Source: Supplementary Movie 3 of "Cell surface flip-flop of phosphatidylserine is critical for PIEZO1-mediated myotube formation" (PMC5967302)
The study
The authors ask how the lipid phosphatidylserine, its movement between the two leaflets of the plasma membrane, and the mechanosensitive calcium channel PIEZO1 relate to myotube formation. They use cultured myoblasts, including C2C12 mouse lines in which single genes are disrupted by CRISPR/Cas9.

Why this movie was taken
It is one of a set of live recordings comparing wild-type and gene-deficient C2C12 cells. According to the supplementary description, these cells lack ATP11A, a flippase that moves phosphatidylserine from the outer to the inner leaflet (the main text lists the two flippase-deficient lines in an order that could be read differently). Single panel, label-free differential interference contrast (DIC), 20x objective; no fluorescent marker. Recording begins 2 days after the switch to differentiation medium. One frame every 20 min, played at 5 frames/s; printed clock in h:min, 00:00 to 33:00. Scale bar 50 µm (unit symbol partly lost in the source).

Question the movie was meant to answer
How do the shapes of these differentiating cells and their contacts with neighbours change, if at all, over time?

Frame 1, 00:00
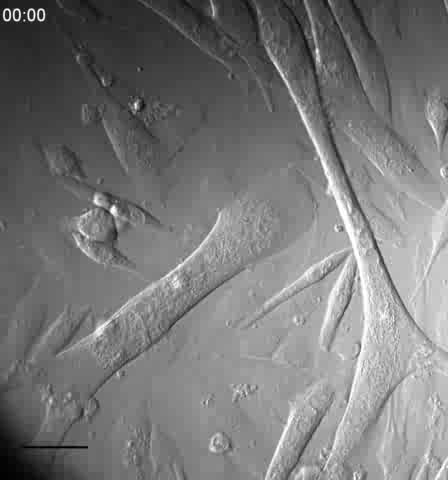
These C2C12 myoblasts, two days into differentiation, are building myotubes: mononucleated cells leave the cell cycle, elongate, adhere to one another and merge their membranes into multinucleated syncytia. In other work, phosphatidylserine shown briefly on the outer leaflet helps fusion. Flippases such as ATP11A return it to the inner leaflet, and the study asks whether that lipid balance governs PIEZO1, whose calcium entry could act through actomyosin to restrain a myotube's shape. Without ATP11A, as these cells are described, the test is whether myotubes stay slender and polarised or keep fusing and spreading.

Fusion has probably already happened here, because several cells are far larger than a single myoblast, although DIC does not resolve their nuclei well enough to count. One long myotube is drawn to a taut waist, then widens and splits into two arms, a shape that could come from branching or from joining another cell. A second, about 40 µm wide, ends in a thin, fan-like lamella facing the first, so its tip is well spread and may be exploring. Two spindle-shaped cells, probably unfused myoblasts or small myocytes, touch the long myotube's flank with their tips; contact alone does not show fusion. Rounded cells and debris suggest some death or detachment.

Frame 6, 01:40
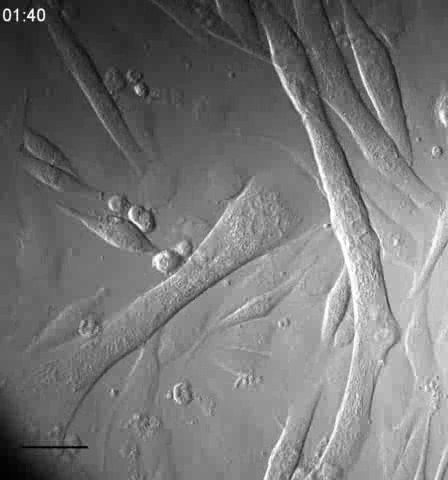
The long myotube gives up one of its two arms and draws that cytoplasm back into a single cylinder. The arm thins over the first hour or so, then between 01:20 and 01:40 it loses its far attachment and shortens to a rounded stub. The former waist thickens meanwhile, from roughly 17 to nearly 30 µm. Actomyosin tension pulling against a weakening adhesion probably drives this, with the loss of stretch letting the waist fill. Because the arm withdraws into the same body, it looks more like an adhesive extension of this myotube than a fused partner.

The broad myotube narrows along its shaft as its far end stretches out, and the edge of its lamella now reaches the long myotube's flank as a fine process. The boundary between them persists, so this is contact without visible fusion. One of the two spindle cells lets go of that flank by 00:40, shortens, then re-elongates, so its contact was reversible adhesion; its neighbour stays attached.

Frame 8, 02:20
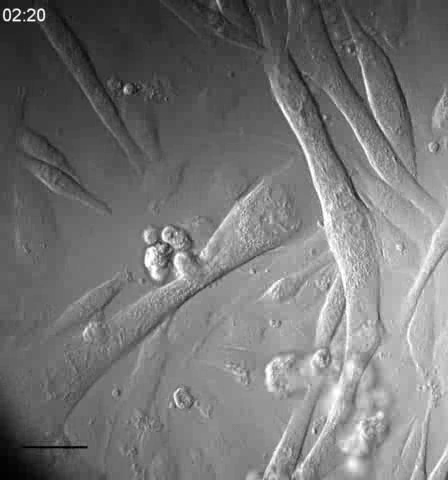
The long myotube is gathering its cytoplasm into its middle. Its mid-shaft swells from about 29 to roughly 35 µm, the stub of the old arm smooths into the flank, and the segment beyond the stub thins, although floating clumps of dead cells partly hide it by 02:20. The end away from the stub also seems to flatten. Continuing actomyosin shortening could explain this, with no new partner needed.

The spindle cell beside the broad myotube loses its elongated form by 02:00, leaving a compact, rounded cluster against that shaft. It most likely contracted and detached, but absorption into the myotube cannot be excluded. The myotube itself thins there while keeping its fan-shaped end, which argues against a large gain of cytoplasm.

A smaller spindle cell pulls in its trailing process and advances toward the long myotube, behaving like a motile, unfused cell. The broad myotube's thin process still reaches the long myotube without visible merging.

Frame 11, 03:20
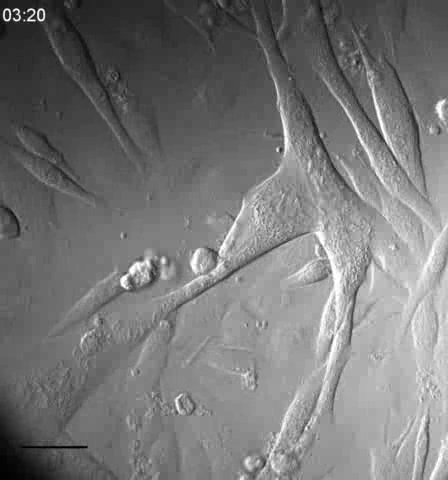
The two large myotubes appear to fuse, tip to flank, between 03:00 and 03:20. The broad myotube's lamella spreads along the long myotube's side but remains bounded through 03:00. By 03:20 that boundary is gone: the granular cytoplasm looks continuous, and both outlines sweep smoothly into one another. Contact was present from about 01:40, so adhesion and membrane preparation probably took much longer than the merger itself. DIC cannot prove content mixing, but the shared outline argues against simple overlap.

The new syncytium immediately behaves as one mechanical body. Its junction widens while all three arms narrow, the broad myotube's shaft falling from roughly 20 to 12 µm, probably as actomyosin tension draws cytoplasm toward the junction. Side-on fusion therefore creates a branched myotube, as might be expected if PIEZO1's restraint were weak, though one event cannot show that.

The small spindle cell reaches the long myotube's flank and shortens but stays distinct. A rounded cell also persists beside the broad shaft, making the absorption suggested earlier less likely.

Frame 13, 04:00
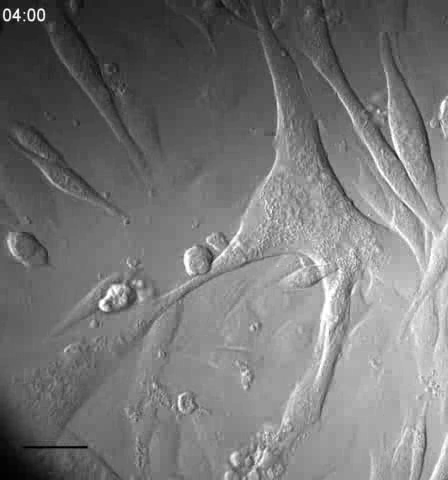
The new syncytium is remodelling from two joined tubes into one broad, spread sheet. The trace of the long myotube's flank, still faintly visible across the junction at 03:20, disappears, and granular cytoplasm extends evenly through the hub, strengthening the case for fusion and content mixing. Between the two lower arms the sharp notch becomes a smooth arch, its crest advancing about 15-20 µm. Such concave edges between fixed anchors typically reflect contractile actin cables balancing membrane spreading; that is inferred here.

The hub also pushes a thin lamella toward the neighbouring myotubes and now appears to touch one, a possible next adhesion site but not a visible fusion. The former broad shaft thins to about 8 µm, so cytoplasm probably continues to drain into the hub.

Along the other lower arm, the slender cells beside it close their gap and look almost like one cylinder, but a remaining internal ridge makes tight alignment as likely as fusion. The small spindle cell stays distinct despite close contact, so proximity alone is not sufficient for merging.

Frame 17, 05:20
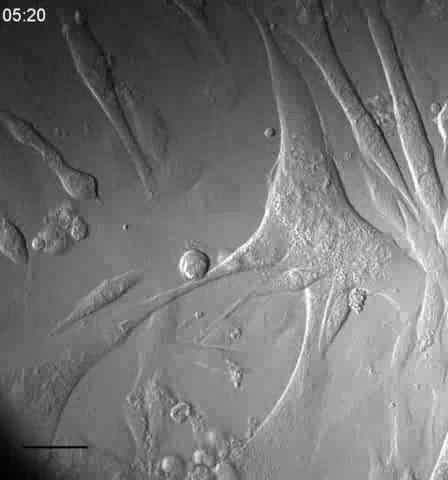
The syncytium keeps flattening and shifts its mass toward the neighbouring myotubes. Granular cytoplasm moves out of the upper arm into the hub, whose spread side advances until its margin borders the bundle by 05:20. The opposite flank draws inward. Adhesion-driven spreading on one side with cortical tension elsewhere could explain this asymmetry; I see no clear fusion with the bundle.

The slender cells aligned in the lower arm come apart from 04:20. One shortens into a pointed spindle by the hub, while the arm itself flattens into a broad sheet with a smooth, concave, probably tensioned edge. Tight alignment therefore now looks likelier than fusion there. The hub margin also spreads across the small spindle cell without erasing its outline, again contact without visible merging.

Away from the syncytium, a compact cell beyond a spindle cell's tip at 04:20 meets it end to end by 05:00. A narrow neck remains, so adhesion and early fusion are both possible.

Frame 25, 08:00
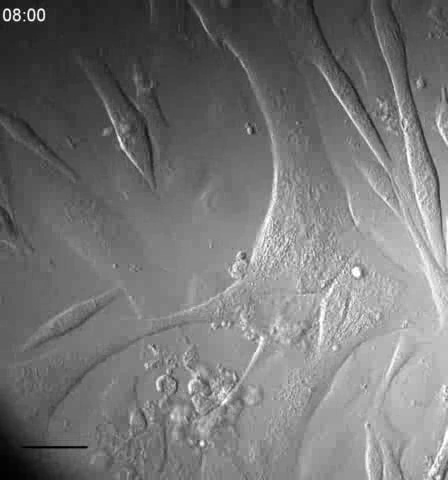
The syncytium keeps spreading into a broad, thin sheet with several adhesive fronts, moving further from the slender shape of a typical myotube. Its upper arm flares from roughly 20 to 50 µm near the end, where its kinked margin now runs into a neighbouring process; a merger there is possible but unproven. Granular cytoplasm also moves into the widening lower arm.

Between the two lower arms, the smooth, probably tensioned arch breaks by 06:20-06:40. Its free corner then travels some 40-50 µm along the lower arm as irregular, ruffled membrane fills behind it, suggesting that local loss of edge tension lets protrusion advance.

The pointed spindle cell by the hub loses its outer boundary by about 07:00 and now lies within the syncytium's outline. Internal ridges persist, so overlap remains as plausible as fusion. A ridge that continues the small spindle cell's lower edge also runs across the hub, so that cell is probably covered and not merged.

The end-to-end pair separates without fusing. Its rounded partner draws back along the spindle cell, lies beside it with its own outline at 06:00 and is gone by 06:40, leaving one tapered cell, so the neck was reversible adhesion. A thin sheet beyond it reaches the syncytium's left arm, a new contact without visible merging.

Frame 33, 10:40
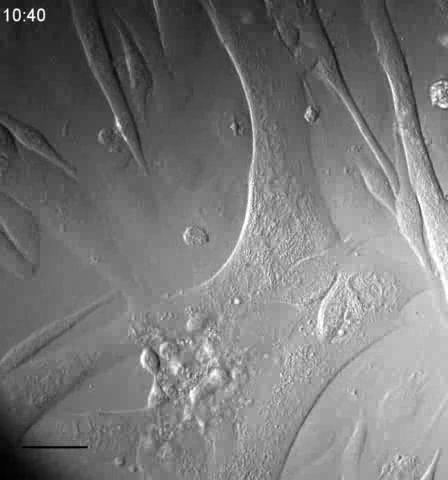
The syncytium keeps spreading, now filling the space between its two lower arms. The ruffled membrane released from the broken arch advances toward the left arm beneath the debris clump, and by 10:40 a thin new edge nearly bridges the gap. The upper arm bows roughly 17 µm away from the bundle without narrowing, its kinked flank smoothing, probably because tension is being redistributed between changing adhesions. A crumpled edge visible by 10:20 between this arm and the neighbouring process makes their suggested merger less likely.

Within the hub, the pointed spindle cell's flank stays sharp, and by 10:20-10:40 a second curved edge bounds a granular patch on the other side of that flank, where the small spindle cell's lower edge had run. Two bounded bodies under or over the sheet favour overlap over fusion for both cells, although folds in the sheet could look similar.

In the bundle, one myotube's upper shaft thins as its lower segment widens beside a teardrop-shaped cell; cytoplasmic redistribution or local fusion could explain this. Far from the hub, a spindle cell lengthens past 140 µm yet stays slender, so spreading is not uniform among these cells.

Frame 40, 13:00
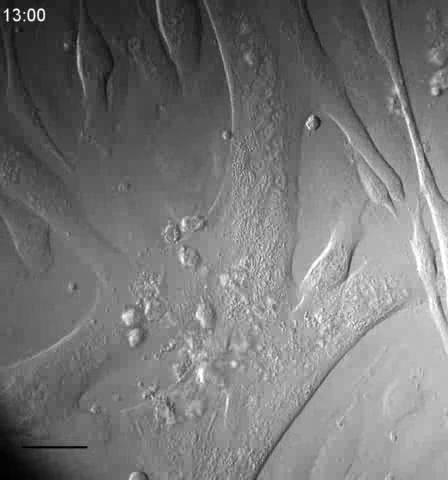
A spindle cell comes back out of the hub intact, so its long stay there was overlap and not fusion. From about 12:00 it extends toward the bundle with its own sharp outline. It emerges from the granular patch and not from the pointed spindle cell, which lies across the ridge from it, so it is most likely the small spindle cell covered earlier. The pointed spindle cell shrinks to a short bright flank by 12:00 and is lost in granular cytoplasm by 13:00, through fusion or deeper overlap. Bare substrate opens between the upper arm and the lobe facing the bundle, so the syncytium is giving up part of its spread margin. Granular cytoplasm instead fills the upper arm, where ring-like bodies, probably nuclei, line up along one flank.

On the opposite side the syncytium widens. Its taut flank fades into thin lamella, and a new concave edge links the left arm to an approaching myotube. The slender cell along that arm loses its outline by about 12:20, through fusion, flattening or overlap.

Elsewhere, adhesions fail. The long spindle cell far from the hub recoils roughly 90 µm and rounds up between 11:00 and 11:20, consistent with stored contractile tension, then elongates again by 13:00. In the bundle, the thinned myotube ends in a blunt tip, separated from its former lower segment, now a slender spindle; this makes fusion there less likely.

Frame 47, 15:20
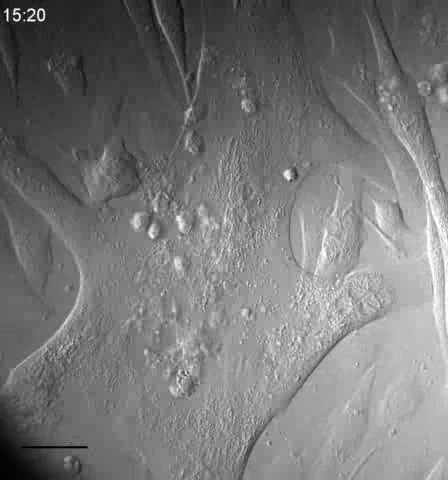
The syncytium flattens further and re-seals much of its lost margin. Its narrow upper arm broadens into a sheet, and between 14:00 and 14:40 the gap beside it closes into an oval window around the escaped spindle cell. That cell keeps its own outline inside, so enclosure has not meant fusion. The window's smooth rim suggests cortical tension holding the opening. The dense cytoplasm of the upper arm disperses into long parallel streaks, probably as the sheet thins along an aligned cytoskeleton.

The approaching left-hand myotube now runs into the sheet without a visible end, its flank continuous with a deepening concave margin. Fusion is likely, though a close overlap could look similar.

The spindle cell that had recoiled and rounded migrates roughly 90 µm to the sheet's margin, rounds up again by 15:00, then spreads flat, still bounded at 15:20. Its return as a motile cell fits an unfused cell that had lost its anchor and not a damaged myotube. In the bundle, the blunt-tipped myotube loses its thick end after 14:00, through flattening or retraction, while the small cell beside it remains distinct.

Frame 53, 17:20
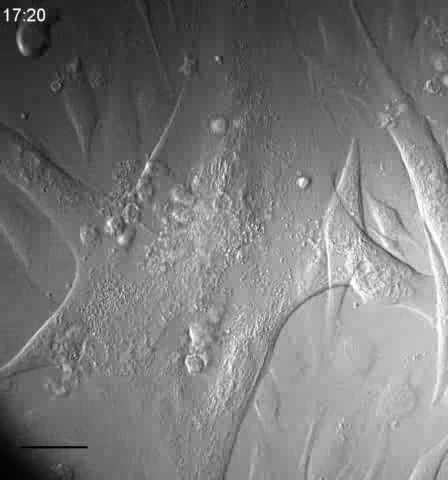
The syncytium slides across the spindle cell it had enclosed without fusing with it. The oval window closes from its left side between 15:40 and 16:20, yet the spindle's flank stays sharp through the granular cytoplasm, and by 17:20 its lower tip emerges beyond the syncytium's opposite margin. Crossing outlines show two stacked cells, so even hours of broad contact have not been enough for merger.

The syncytium is also becoming more contracted on this side. The lower arm's flank retreats roughly 30 µm and bends into a deep arch as granular cytoplasm gathers along it, probably because cortical tension now exceeds protrusion. The lobe beyond the arch extends toward the bundle between two concave edges, suggesting a new anchor there, but visible boundaries argue against claiming fusion.

The spread cell at the upper left margin rounds up by 16:00, then moves away, so its attachment was reversible. Granular cytoplasm running from the left-hand myotube into the sheet modestly strengthens the case for their fusion.

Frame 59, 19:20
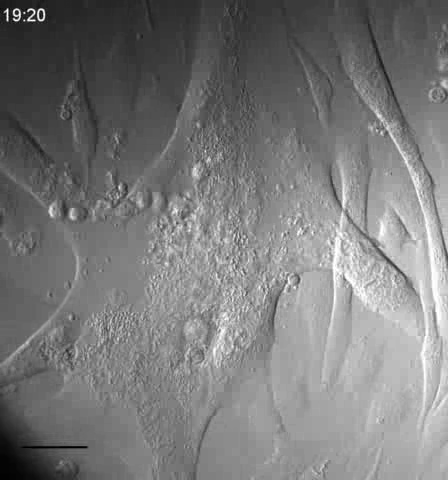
The syncytium is pulling its cytoplasm into thick masses joined by much thinner sheet. Granular cytoplasm packs into the hub and the bundle-facing lobe, while the lobe's connection to the hub clears. The escaped spindle cell still crosses that connection with sharp outlines and pushes its lower tip roughly 30 µm further, confirming stacking without fusion. The lobe reaches a bundle myotube, but a boundary persists.

The deep arch loses its smooth lower flank around 18:20-18:40. The thick arm draws inward while thin membrane appears outside it, so the edge's tension has probably dropped locally, although an underlying flat cell could supply some of that outline.

Granular cytoplasm withdraws from the bridge to the left-hand myotube, leaving a clear sheet. The fusion I favoured there is now less certain; a thinned bridge or overlap both fit.

Within the bundle, a myotube narrows from about 28 to 16 µm beside the lobe as its upper shaft thickens, probably by cytoplasmic redistribution.

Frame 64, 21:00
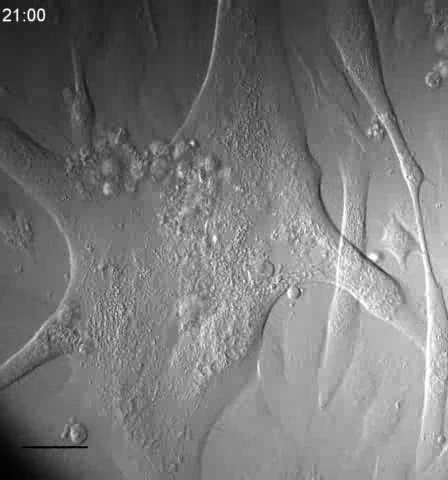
The syncytium is drawing its margins back under tension, though its anchors hold. The upper arm changes from a diffuse sheet to a sharply bounded one, its outer flank moving in roughly 15 µm while its other flank becomes one continuous curve into the bundle-facing lobe. Irregular membrane beyond the lower arm withdraws between about 20:00 and 20:40, leaving a smooth concave flank. Cortical actomyosin probably contracts between adhesions, as the curved edges suggest.

The lobe's granular cytoplasm narrows from about 45 to 30 µm and ends bluntly, while granules refill its link to the hub. Flow back along the lobe is likely. Clear, thin sheet still reaches the bundle myotube, so contact outlasts this withdrawal without visible fusion. The stacked spindle cell keeps its outline, widens and extends about 20 µm more.

That bundle myotube pinches to roughly 6-8 µm below a new bulge, while its lower segment thickens, consistent with cytoplasm moving along it. The small neighbouring cell becomes star-shaped but remains separate.

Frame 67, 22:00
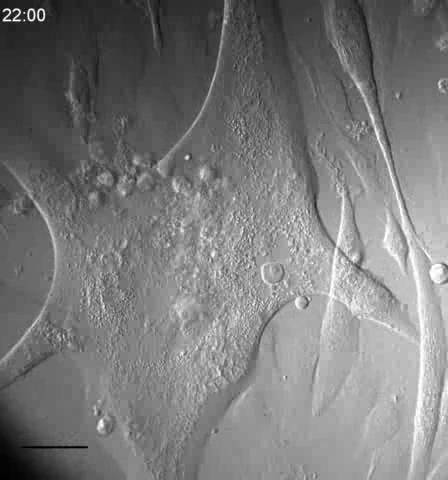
The syncytium resumes spreading on one flank, so the earlier pull-back was not uniform. Its concave left margin advances about 15 µm and stays smooth and probably tensioned, while granular cytoplasm refills the cleared bridge to the left-hand myotube, mostly between 21:40 and 22:00. That two-way traffic makes fusion there more likely again, though overlap remains possible.

The stacked spindle cell abandons its upper attachment. Its broad end tapers by 21:40, then draws down to a point, leaving a beaded trail by 22:00 that probably consists of retraction fibres. Its lower part stays spread beyond the syncytium, as in an unfused cell migrating with its rear released.

In the bundle, the myotube's bulge vanishes by 21:20-21:40. The shaft becomes a long strand of about 6-8 µm between a thick upper body and a fuller lower segment, so cytoplasm has probably drained both ways under tension. The star-shaped neighbour narrows into a spindle alongside but keeps its boundary, as does the syncytium's lobe where it meets this myotube.

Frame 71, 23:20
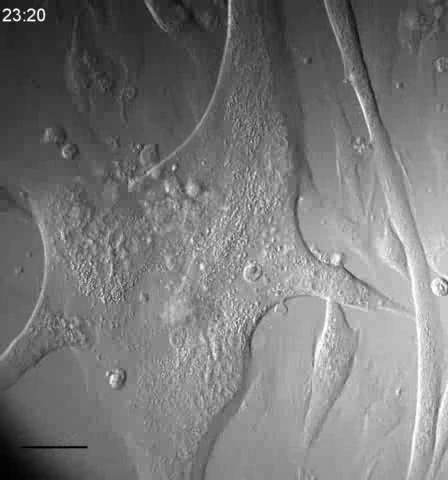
The spindle cell that was stacked with the syncytium finally pulls free, showing again that the two never shared cytoplasm. Its upper end draws steadily through the lobe: its outline still crosses the lobe at 23:00, but by 23:20 its tip only touches the lobe's lower margin. As its rear comes in, its body becomes narrower, thicker and more granular, probably through rear contraction.

The lobe also tapers, from about 34 to 24 µm at mid-length, into a thin process that still reaches the bundle myotube. The elbow above it moves in about 14 µm while the opposite margin advances roughly 8 µm, so mass shifts toward the left. Granules there condense into a wedge.

In the bundle, the drawn-out strand refills, mostly after 22:40, to about 18 µm as the thick upper body slims. Stored cytoplasm probably flows down it, so the thinning was reversible and not a step toward severing. The small neighbour flattens against the shaft and its outline fades; fusion cannot be judged yet.

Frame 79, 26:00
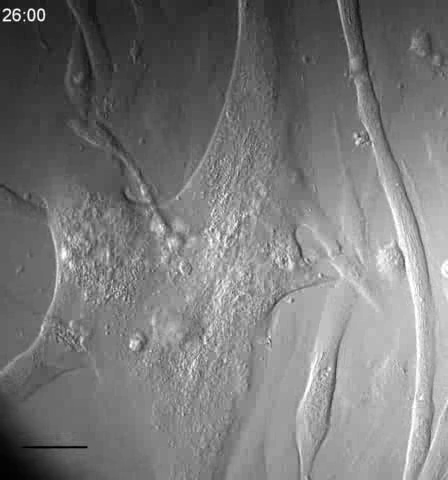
The syncytium gives up its lobe toward the bundle, so hours of contact with that myotube ended without fusion. After a brief push of granules outward at 23:40, cytoplasm drains back, and between 25:00 and 25:40 the thin process lets go; its tip has withdrawn roughly 50 µm, leaving a dense granular clump by the hub. The arch beside the upper arm deepens by about 35 µm and the left margin moves in about 8 µm, so contraction probably outweighs protrusion around much of the sheet.

The freed spindle cell carries its body about 40 µm further away, then spreads a clear sheet behind it that touches the retracting lobe. Another spindle cell meets the upper arm around 24:20-25:00 and leaves by 25:40. A slender process then reaches the arch, extending over its edge by 26:00, with boundaries intact.

The bundle's small neighbour rounds up against the shaft, so its earlier fading was flattening, not fusion.

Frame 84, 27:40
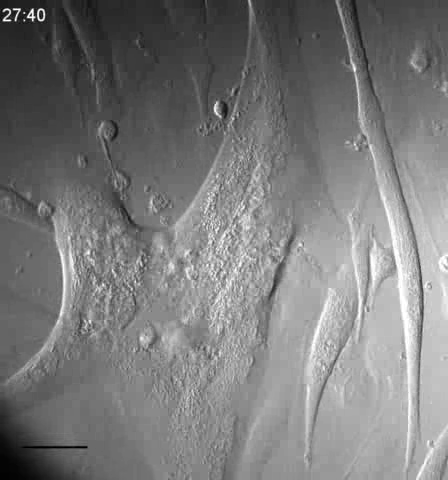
The syncytium keeps contracting between its remaining anchors. By 27:00 the remnant of its bundle-facing lobe is drawn into the hub, leaving a short, dark edge. The arch beside the upper arm deepens by about another 18 µm, the left margin creeps in only about 5 µm, and the upper arm tapers. Granules stay packed in the hub, so tension probably gathers cytoplasm there.

The freed spindle cell reverses. Its granular body moves about 50 µm back toward the syncytium as its tail retracts, so the sheet I described as behind it has become its front. It remains separate.

The slender process at the arch collapses by 26:20 into rounded bodies on a thin stalk, suggesting detachment or death, and not fusion.

In the bundle, the small neighbour flattens again into a star, bounded beside a thickening spindle. The myotube's lower segment thins from about 16 to 5 µm near its end, probably by retraction or upward cytoplasmic flow.

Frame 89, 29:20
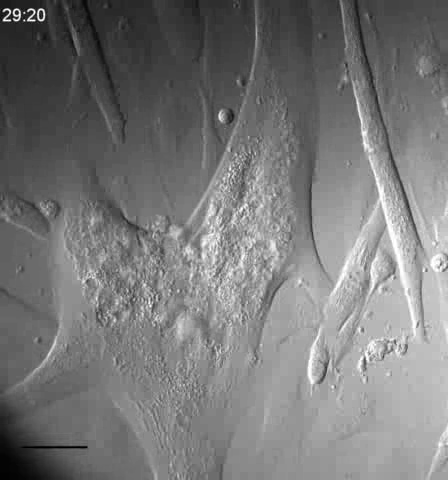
The syncytium concentrates its granular cytoplasm in the hub. Granules withdraw up to about 18 µm from the left margin and also down the upper arm, leaving clear lamella, so cytoplasm retreats faster than the adherent edge. A smooth, sharpening edge now links the upper arm to the freed spindle cell; if this sheet is the syncytium's, its withdrawal from this side was less complete than I described.

The bundle myotube loses its distal anchor. Its tail releases between 28:20 and 28:40 and recoils roughly 120 µm, consistent with stored tension. The blunt end re-extends about 30 µm by 29:00, while crumpled material left behind, probably collapsed tail membrane, compacts into a clump.

The freed spindle cell reaches that myotube's flank by 28:40, then pulls in its tail about 50 µm, ending in a knob. The slender spindle beside it loses its separate upper outline, but lower ridges persist, so alignment or overlap remains as plausible as fusion. The small neighbour keeps its boundary.

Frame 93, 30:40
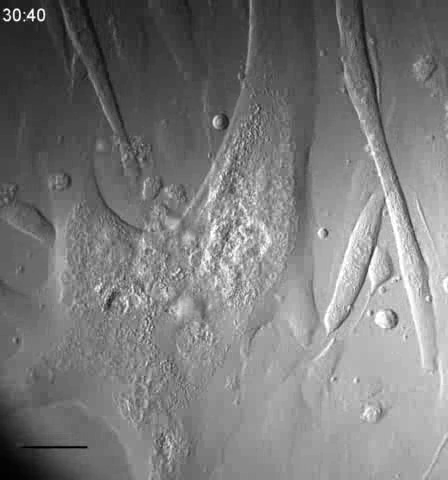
The syncytium reverses its concentration and flows outward again. From about 30:00, its taut lower-left margin fades, and granular cytoplasm runs some 50 µm into the sheet behind it while breaking into clumps along the lower arm. Tension there has probably dropped, letting cytoplasm return. Toward the bundle, thin lamella fills much of the small arch below the hub as the edge joining it to the freed spindle cell loses its sharpness. In contrast, the notch beside the upper arm tightens into a smooth curve, so tension is local.

The freed spindle cell draws in its knobbed end by roughly 35 µm. By 30:20 it lies where the slender spindle lay, in one cigar-shaped outline without the earlier ridges. A pale strip continuing the slender spindle's lower end still runs outside that outline, so overlap or flattening is as plausible as fusion. The small neighbour stays separate.

The bundle myotube re-extends about 25 µm, its mid-shaft slimming as its upper part thickens. Another tapered cell, probably a myotube, advances a similar distance toward the notch, without visible fusion.

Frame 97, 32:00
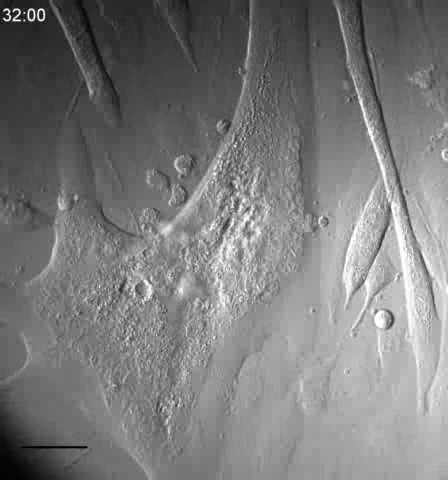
The syncytium goes on spreading its granular cytoplasm outward, almost reversing its concentration in the hub. Granules climb roughly 40 µm up the upper arm and fill the lower-left sheet out to a newly sharp margin. Its clear lamella toward the bundle also advances about 30 µm. Lower cortical tension probably lets cytoplasm re-enter the adherent sheet, while concave edges between horn-like anchors show that tension persists locally.

The tapered myotube extends toward the notch by about 31:20, its thick tip stopping about 30 µm short while only a fine process seems to reach the edge. It then recoils some 60 µm between 31:40 and 32:00, leaving a blunt end and thin strands, probably retraction fibres. That is at most transient adhesion, too weak to resist stored contraction, and not fusion.

The cigar-shaped cell shortens from about 120 to 95 µm and thickens as one body without internal ridges, which fits fusion but also a single cell contracting; its small neighbour keeps its own outline. The bundle myotube extends another 30-35 µm into a tapered tip and widens above it, through cytoplasmic inflow or overlap with the slender process alongside.

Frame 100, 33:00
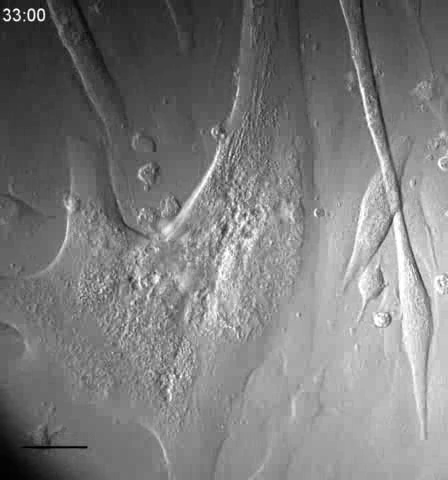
The syncytium ends the recording still remodelling. Its granular cytoplasm moves about 25 µm past the former lower-left flank and a similar distance toward the bundle, while granules near the end of the lower arm recede and that arm's edge shortens into a small arch. Tension has probably eased locally while persisting beside new outflow. The left horn loses its pointed tip as the tapered myotube re-extends toward it, without visible fusion.

The cigar-shaped cell extends a process about 35 µm across the bundle myotube and out the other side, so they overlap without merging. The small neighbour rounds up, still separate. The bundle myotube advances another 20 µm and keeps its bulge, supporting inflow, but pinches to about 5 µm above it, so two cells joined end to end remain possible.

Over 33 hours, one likely early fusion gave a broad, shape-shifting sheet while many later contacts stayed unfused. Attributing this to ATP11A loss requires the wild-type comparison.

